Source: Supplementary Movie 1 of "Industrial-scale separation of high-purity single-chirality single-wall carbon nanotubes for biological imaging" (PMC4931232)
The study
The authors separate nanotubes of one chirality, (9,4), by gel chromatography, coat them with a biocompatible surfactant (DSPE-PEG), and test them as a near-infrared (NIR) fluorescent probe in living mice.

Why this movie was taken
It is the dynamic imaging experiment. An anaesthetised female nude mouse (BALB/c nu/nu) has a cannulated needle in the tail vein; the (9,4) nanotube dispersion (100 or 200 µl) is injected after imaging has begun. Single greyscale panel, whole-body view. Grey level is NIR emission passed by a 1,000-nm long-pass filter under 735-nm LED illumination; (9,4) nanotubes emit near 1,100 nm. InGaAs camera, 640 × 512 pixels, 100 ms exposure per image. Frame interval, injection frame and dose for this mouse are not given in the main text; no clock or scale bar is visible in the two frames seen. No uninjected mouse is shown alongside.

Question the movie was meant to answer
How does the NIR signal change over time across the body around the injection, and which parts of the body can be distinguished, and when?

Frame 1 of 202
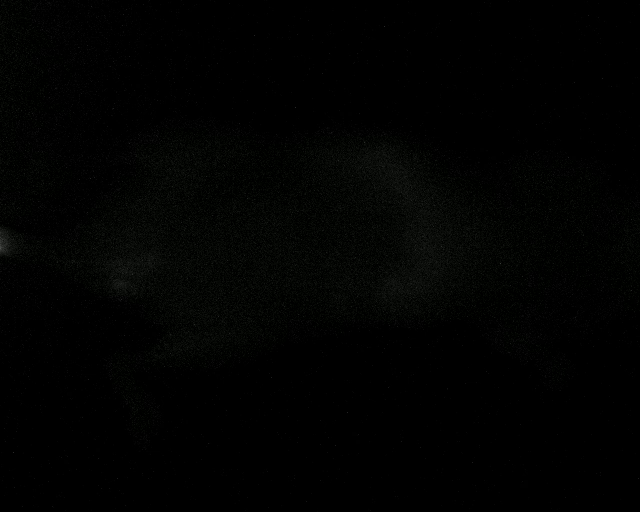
The system is the circulation of an anaesthetised mouse, with nanotubes acting as a tracer of its blood. Blood from the tail vein normally drains through the caudal vena cava to the right heart, crosses the lung capillaries, and leaves the left heart for the organs; in mice a full circuit takes only seconds. A bolus should therefore mark lungs first, then well-perfused organs such as liver, spleen and kidneys. In other studies, PEG coating slows capture by liver and spleen macrophages, keeping nanotubes in plasma longer. The signal reports nanotube content weighted by depth, because tissue scatters and absorbs both excitation and emission.

The body appears to be at baseline, with little or no nanotube in the circulation: trunk and limbs emerge only after 14-fold brightening, and no vessel stands out. The strongest signal is on the tail, at the edge of the field, probably dispersion in or near the cannula. The weak trunk glow includes a curved band across the front of the trunk and a small spot near the tail base. These could be autofluorescence, including from food or waste, leaked excitation light or uneven illumination; an earlier dose or slight leakage of tracer cannot be excluded. The band's position alone does not identify it as liver or lung.

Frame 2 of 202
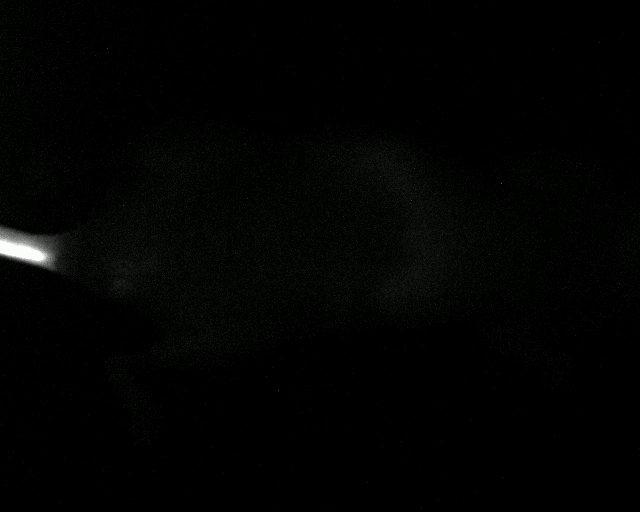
The injection has begun: nanotube dispersion is running up a tail vein toward the body, probably as a nearly undiluted plug, because the injected stream displaces much of the slow blood in so narrow a vessel. A saturated column now fills the tail from the field edge almost to the tail root, where only a faint glow marked the edge before. The column lies toward one side of the tail with a wider glow on the other, as expected if one lateral vein carries the tracer and the tail tissue scatters its light. A narrow track argues against a large leak around the vein, though saturation could hide a small one.

The rounded end may be the bolus front, or the point where the vein dives beneath thicker tissue. The trunk band and the spot near the tail base look unchanged, so this bolus has not visibly reached the trunk, and both remain baseline signals. Without a frame interval, its speed cannot be given.

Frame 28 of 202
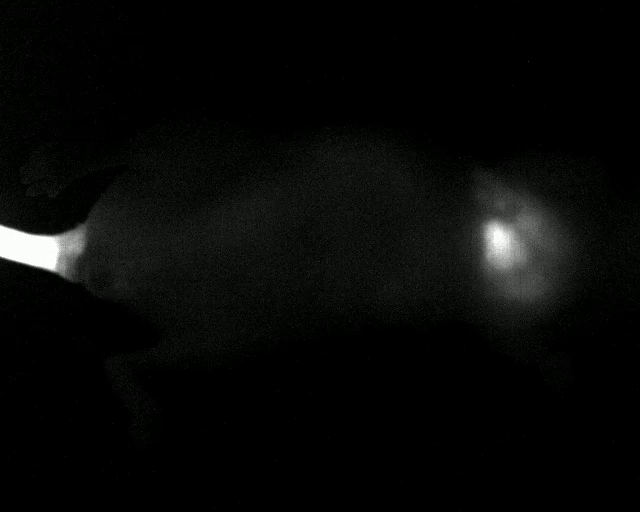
The tracer has reached the chest and is filling the heart and pulmonary circulation. A faint compact spot appears first, around the midline; brighter lobes then spread forward and to both sides as the spot strengthens. This order fits blood entering the right heart and then the lung vessels, though scattering blurs the border between heart and lungs and the chambers cannot be told apart. Before the chest brightened strongly, a dim oblique streak appeared in the trunk, probably the deep caudal vena cava, and it is now fading. Liver, spleen and kidneys do not stand out, so any systemic filling is still below detection here.

The tail column barely moved at first, then widened and brightened as the main injection arrived. Its end stays near the tail root although tracer is in the chest, so it probably marks the vein diving deep rather than the bolus front. The curved trunk band lies behind the filled chest, which argues against lung.

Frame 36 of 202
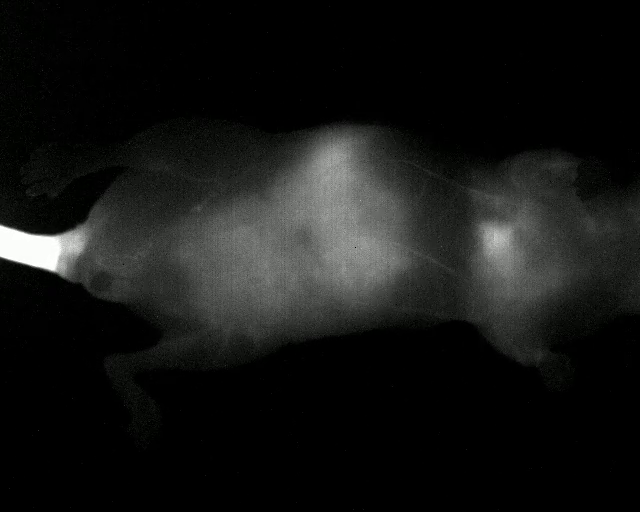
The bolus has crossed the lungs and is filling the systemic circulation through the left heart. Heart-region signal peaks near frame 31 and then weakens while the abdomen climbs steeply; opposite changes cannot come from a camera gain shift. The fall is centred on the compact midline source, probably blood in the heart, whose excess over the surrounding chest drops by nearly half. The outer lung lobes do not clearly dim; they lose their outline as tissue around them brightens. Strong filling beyond the chest shows that much tracer passes the lung capillaries, but a retained fraction cannot be excluded.

One flank focus emerges first and stays brightest, with the rest of the abdomen close behind. It may be a richly perfused organ near the surface, such as kidney or spleen, but scattering prevents naming it. Widespread abdominal signal probably includes gut circulation. The darker zone just behind the chest could be liver, whose mainly portal supply arrives later and whose pigments absorb light; it overlaps the curved band seen at baseline.

Neck and forelimbs also brighten, and thin superficial vessels sharpen along the trunk; artery and vein cannot be separated. The tail remains saturated, so residual inflow cannot be judged.

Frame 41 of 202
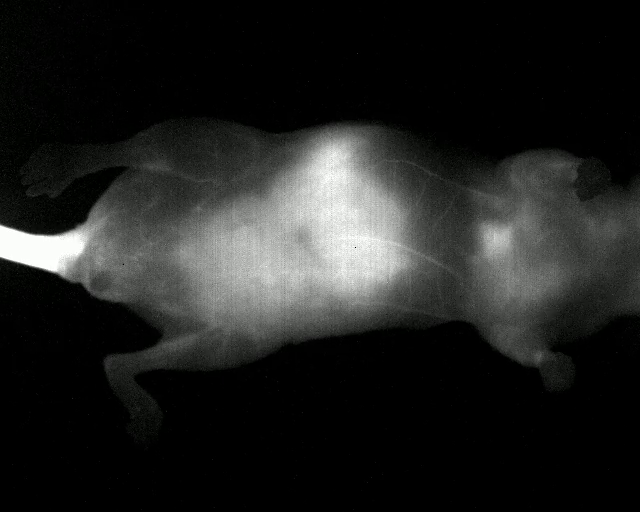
The systemic vessels are still filling, and the tracer is now reaching skin and limbs as well as viscera. Abdominal signal climbs steadily without a plateau, and the front abdomen has caught up with the flank focus, so that focus had an early lead rather than exclusive uptake. Hindlimbs and pelvic region remain dimmer than the abdomen, consistent with lower blood flow in resting muscle and skin. Superficial trunk vessels sharpen, with fine branches crossing the dark zone; tracer is evidently in vessels overlying it.

The dark zone lags well behind the abdomen. If it is liver, delayed portal inflow and light absorption remain plausible, and there is no sign of rapid macrophage capture.

Heart-region signal falls to a minimum near frame 39 and then climbs quickly, while the chest's rear border moves very little. Breathing therefore does not explain the recovery: more tracer is entering the heart, either from continued injection or as the first blood returning from quickly perfused tissue. The tail-root glow brightens steeply just beforehand and extends toward the body, which favours continued inflow, although arterial blood reaching the tail would add to it and saturation prevents measuring the rate.

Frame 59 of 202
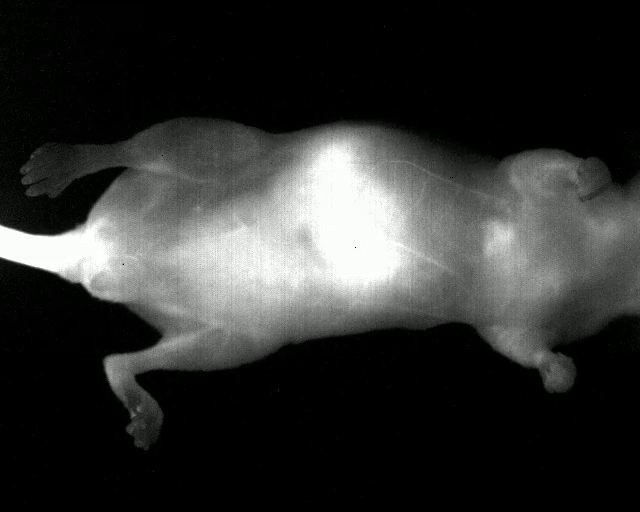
A second wave of tracer passes through the heart, after which the systemic bed takes a second step upward. The heart region continues the climb begun near frame 39, peaks at about frame 47 and falls back. The abdomen pauses between about frames 44 and 52, then rises again, as expected once the wave has crossed the lungs. This wave trails the first by about 17 frames. The tail root showed a matching second rise a few frames before the heart, and its glow now spreads into the pelvis, so a second push of injectate is the likelier source. Recirculation is not excluded: arterial filling also brightens the tail, and saturation hides the true heights of the two heart peaks.

The chest's rear border jumps tailward for a single frame at 47, 52 and 57, probably breaths. The paws, dark earlier, now show their digits, so tracer has reached the far ends of the limbs. Superficial trunk vessels lose contrast as the tissue around them brightens, probably from capillary filling plus scattered deep light.

The front abdomen pulls ahead of the rear and saturates. It could be liver receiving portal blood, making the dimmer zone before it lower chest, but spleen, kidney and gut remain possible. Blood volume alone could explain it; uptake is not shown.

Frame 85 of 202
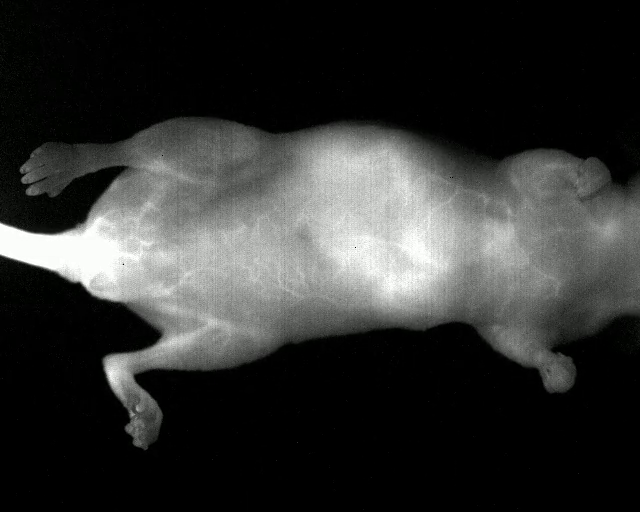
Tracer is washing out of the early-filling abdominal bed and appearing in later-filling tissue and skin vessels. The front abdomen stays saturated at first, then dims from its rear and one flank, while the once-dark zone behind the chest brightens, so a camera gain change cannot explain the shift. Falling signal shows that much of the earlier peak was transient blood-borne tracer rather than retention.

The late rise fits liver filling through the portal vein as gut and spleen drain into it. This makes my previous assignment of the front abdomen to liver and the dim zone to lower chest less likely; the lagging zone is the better liver candidate. The timing is not specific, however: hindlimbs and paws brighten over the same interval, so body wall and skin over the zone could supply part of its rise. Portal blood and early macrophage uptake cannot yet be separated.

The early, straight trunk vessels fade as winding, branched networks sharpen over the pelvis, abdomen and armpit. This order suggests arteries first and draining skin veins later, helped by lower deep glow. The tail stays saturated, and its root may still be feeding nearby veins directly.

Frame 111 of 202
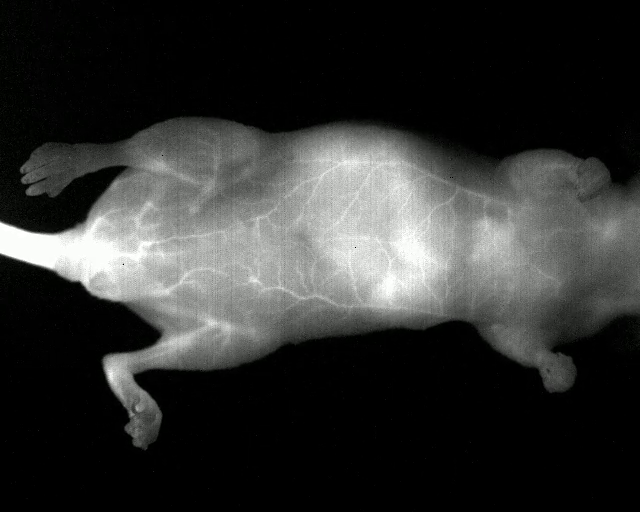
Skin and body-wall veins are filling with tracer that has already passed through their capillaries. Fine oblique branches over the flanks become distinct first, then the long vessels they join sharpen between groin and armpit on both sides. That order, gradual and over already bright skin, fits tributaries draining into collecting veins, probably the superficial epigastric and lateral thoracic systems. Their armpit ends re-sharpen along nearly the same lines as the early trunk vessels, as expected where an artery and its companion vein run together. Flow direction is not resolved. Branches far from the tail, on both flanks, argue against direct spread from the injection site as the main source.

The zone just behind the chest keeps brightening around two foci until about frame 95 and then dims, so here too a late arrival is followed by partial washout. The rest of the abdomen loses little more and is nearly level by frame 100, so real filling contributes to the vessels emerging there. The foci could be liver, but retention cannot be told from blood content.

About every five frames the heart region's rear border shifts tailward for a frame and the foci broaden, probably a breath as the diaphragm descends. Tail-root glow recedes slightly, so inflow may be waning.

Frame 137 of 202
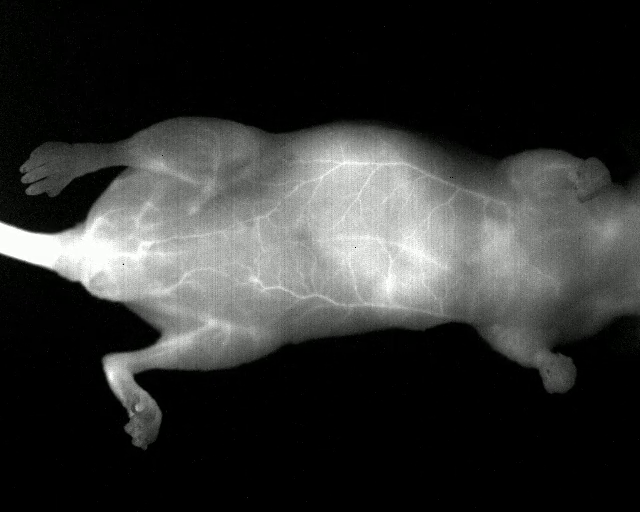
The circulation is approaching an evenly mixed state: the body-wall collecting veins stay well filled, and only the zone behind the chest is still visibly losing tracer. Its two foci dim until about frame 120 and then hold, while the abdomen behind them stays level. As they fade, one resolves into a narrow oblique streak and the other into a thin vessel crossing the flank. The streak follows the course of one of the early trunk vessels. Lines this sharp must lie near the surface, so at least part of the foci was probably body-wall vessels seen over diffuse deep glow, which weakens my suggestion that they were liver.

The long groin-to-armpit veins strengthen on both flanks and then level off, consistent with their tributaries continuing to deliver tracer-laden blood. Deep glow around them scarcely falls over this stretch, so most of that gain is real filling. Limbs, paws and heart region change little apart from a brief breathing shift about every five frames, as expected if nanotubes remain in circulating blood and first-pass differences are evening out. No organ accumulates strongly, so liver or spleen capture is not evident, though it could be hidden by falling blood signal. The tail is still saturated.

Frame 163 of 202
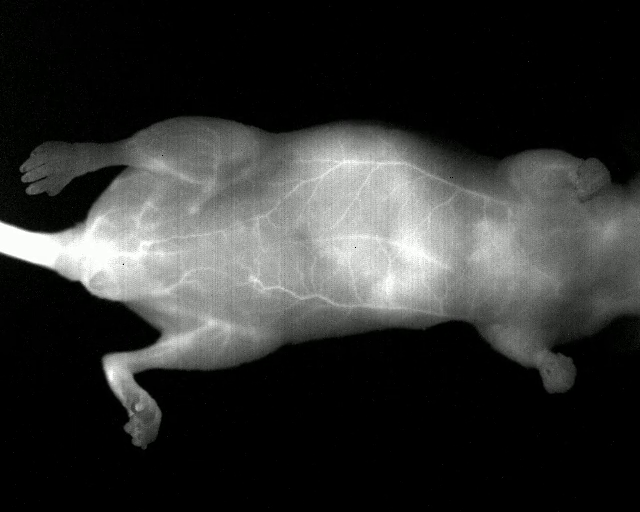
The circulation has reached a near-steady distribution: first-pass differences have largely evened out, and no new region fills or empties. The groin-to-armpit veins, hindlimbs and paws hold almost constant signal, as expected if most tracer stays in circulating blood; the front abdomen drifts down by only about 4%. In other studies, PEG-coated nanotubes persist in plasma for hours, but this stretch cannot test clearance.

The main variation is a breathing cycle that repeats about every five frames. In each breath the heart-region patch strengthens and its rear border moves tailward, the two foci behind the chest broaden, and nearby tissue dims; all return within a frame or two, with the pelvis steady. The diaphragm descending and pushing the upper abdominal organs tailward would do this, and the present frame falls on such a breath.

The narrow streak described at frame 137 is clearest between breaths. Diffuse glow around it moves with breathing, so a deeper contribution, perhaps liver, remains possible. With no sustained rise, organ capture is not shown. The saturated tail still hides any residual inflow.

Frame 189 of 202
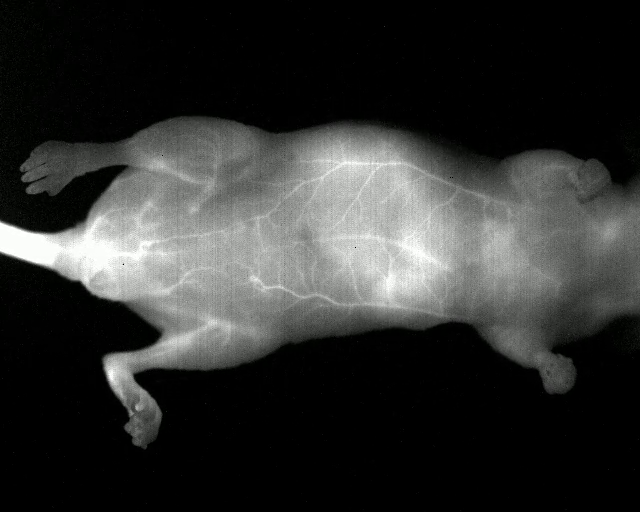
The mouse's tracer distribution stays near steady: the groin-to-armpit veins, limbs and paws keep almost constant signal, as expected if nanotubes remain mainly in circulating blood. No region accumulates tracer steadily, so clearance and organ capture both remain undetected over this short stretch.

The chest and upper abdomen move together in repeated breaths, five of them in this interval, again about five frames apart. Each time the heart-region patch broadens and strengthens as its rear border moves toward the tail, and the glow around the two foci spreads; within a frame or two the border returns headward, the glow contracts and the fine branches sharpen. The long pause at rest between brief excursions fits the slow, end-expiratory breathing of an anaesthetised mouse. The present frame lies in such a pause. Because the cycle returns to the same level each time, it is not a new wave of tracer, although its period in seconds cannot be given.

Sharp vessels cross both foci while diffuse glow persists around them, so they probably combine superficial vessels with deeper blood, perhaps in liver. The tail remains saturated.

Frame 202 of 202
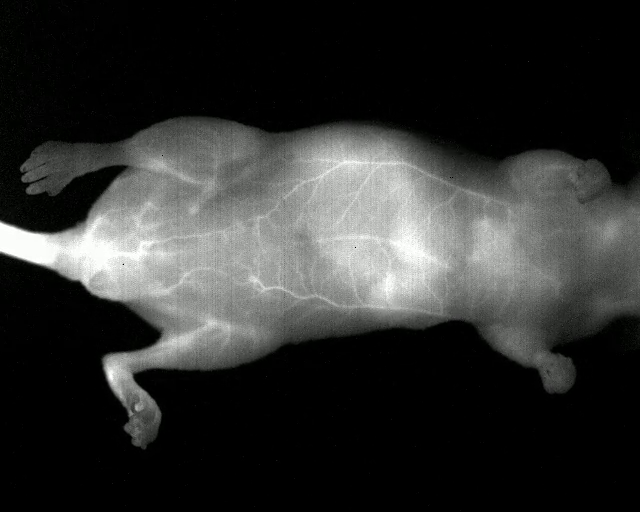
The mouse ends the recording with its tracer near evenly mixed in the blood: groin-to-armpit veins, pelvis, limbs and paws hold their signal, and no organ shows sustained uptake.

Three more breaths occur here, at the same five-frame spacing, and the recording stops on the third. In each, the heart-region patch strengthens and its rear border moves toward the tail while the foci become more diffuse and nearby fine branches blur; the first two are followed by full return to rest. The last change is therefore one more descent of the diaphragm and argues against new tracer.

Over the whole movie, the first pass separates the body by arrival time: chest, then abdomen, then limbs and skin, with body-wall veins becoming clear last. That order reports perfusion. Liver, spleen and kidney were never securely identified, and clearance and macrophage capture would need longer imaging. The tail stays saturated, so residual inflow remains unmeasured, though the slow fading of the unsaturated glow at its root suggests that it is small.

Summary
Injected nanotubes trace blood through an anaesthetised mouse, with signal reporting content weighted by depth. At frame 1 the trunk shows only a faint baseline. Tracer fills the tail vein by frame 2, and by frame 28 it has reached the chest, probably right heart and then lung vessels. From frame 31 to 36 the heart region weakens while the abdomen brightens, so much of the tracer has crossed the lung capillaries; retention of a fraction is not excluded. Neck, limbs and skin follow. A second wave crosses the heart, starting near frame 39 and peaking near 47, and the abdomen takes a second step after about frame 52. Renewed injection is the likelier cause, since the tail root rises first, but recirculation is possible.

By frame 85 the early-filling abdomen is dimming while a once-dark zone behind the chest brightens, possibly liver receiving portal blood; this zone peaks near frame 95 and then partly washes out. Body-wall collecting veins sharpen between frames 85 and 137, mainly by filling. From then to frame 202 the distribution is nearly steady, as expected if tracer stays in circulating blood. The remaining change is breathing, a brief shift of heart region and upper abdomen about every five frames. Sustained organ uptake was not detected.

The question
The movie answers partly. Regional timing is clear in order: tail (frame 2), heart and lung region (by 28), abdomen (by 36), limbs and digits (by 59), then collecting veins from groin to armpit (clear from about 111, and persisting to 202). Heart-region signal peaks twice and settles, the abdomen peaks later (about frame 62) and partly washes out, and skin veins and limbs rise late and then plateau.

Heart region, limbs and superficial veins can be distinguished; lungs are likely but blurred into the heart. Liver, spleen and kidneys are not securely identified. Unknown frame interval prevents timing in seconds, saturation hides tail inflow, heart peaks and some abdominal peaks, and one animal cannot show variation.

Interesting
1. The zone behind the chest fills after the rest of the abdomen, reaching half its later level near frame 55 against about 36 for the abdomen. This could be portal delivery to liver, but hindlimbs, paws and flank skin fill at much the same time (frames 46 to 58), so overlying body wall is an alternative; low to moderate confidence. Organ outlines from X-ray or dissection, plus regional time courses or component analysis, would test it; brief portal occlusion should delay filling.

2. The early, straight trunk vessels fade by about frame 85, then lines sharpen again along nearly the same course as the armpit ends of the long collecting veins. Arteries and companion veins seen in turn would explain this; one vessel whose contrast dipped over bright deep tissue is the alternative. Confidence is moderate for veins, low for flow direction. Faster imaging with a smaller bolus, followed by superficial Doppler ultrasound, would decide.

3. The two hindlimbs differ: one lower leg is about three times brighter than the other from frame 85 on. The dimmer leg does not fill later, and both hind paws reach half level together, so limb posture and uneven illumination are more likely than delayed perfusion; low confidence. Repositioning the limbs, swapping the injected lateral tail vein and measuring limb flow by laser Doppler would separate these.

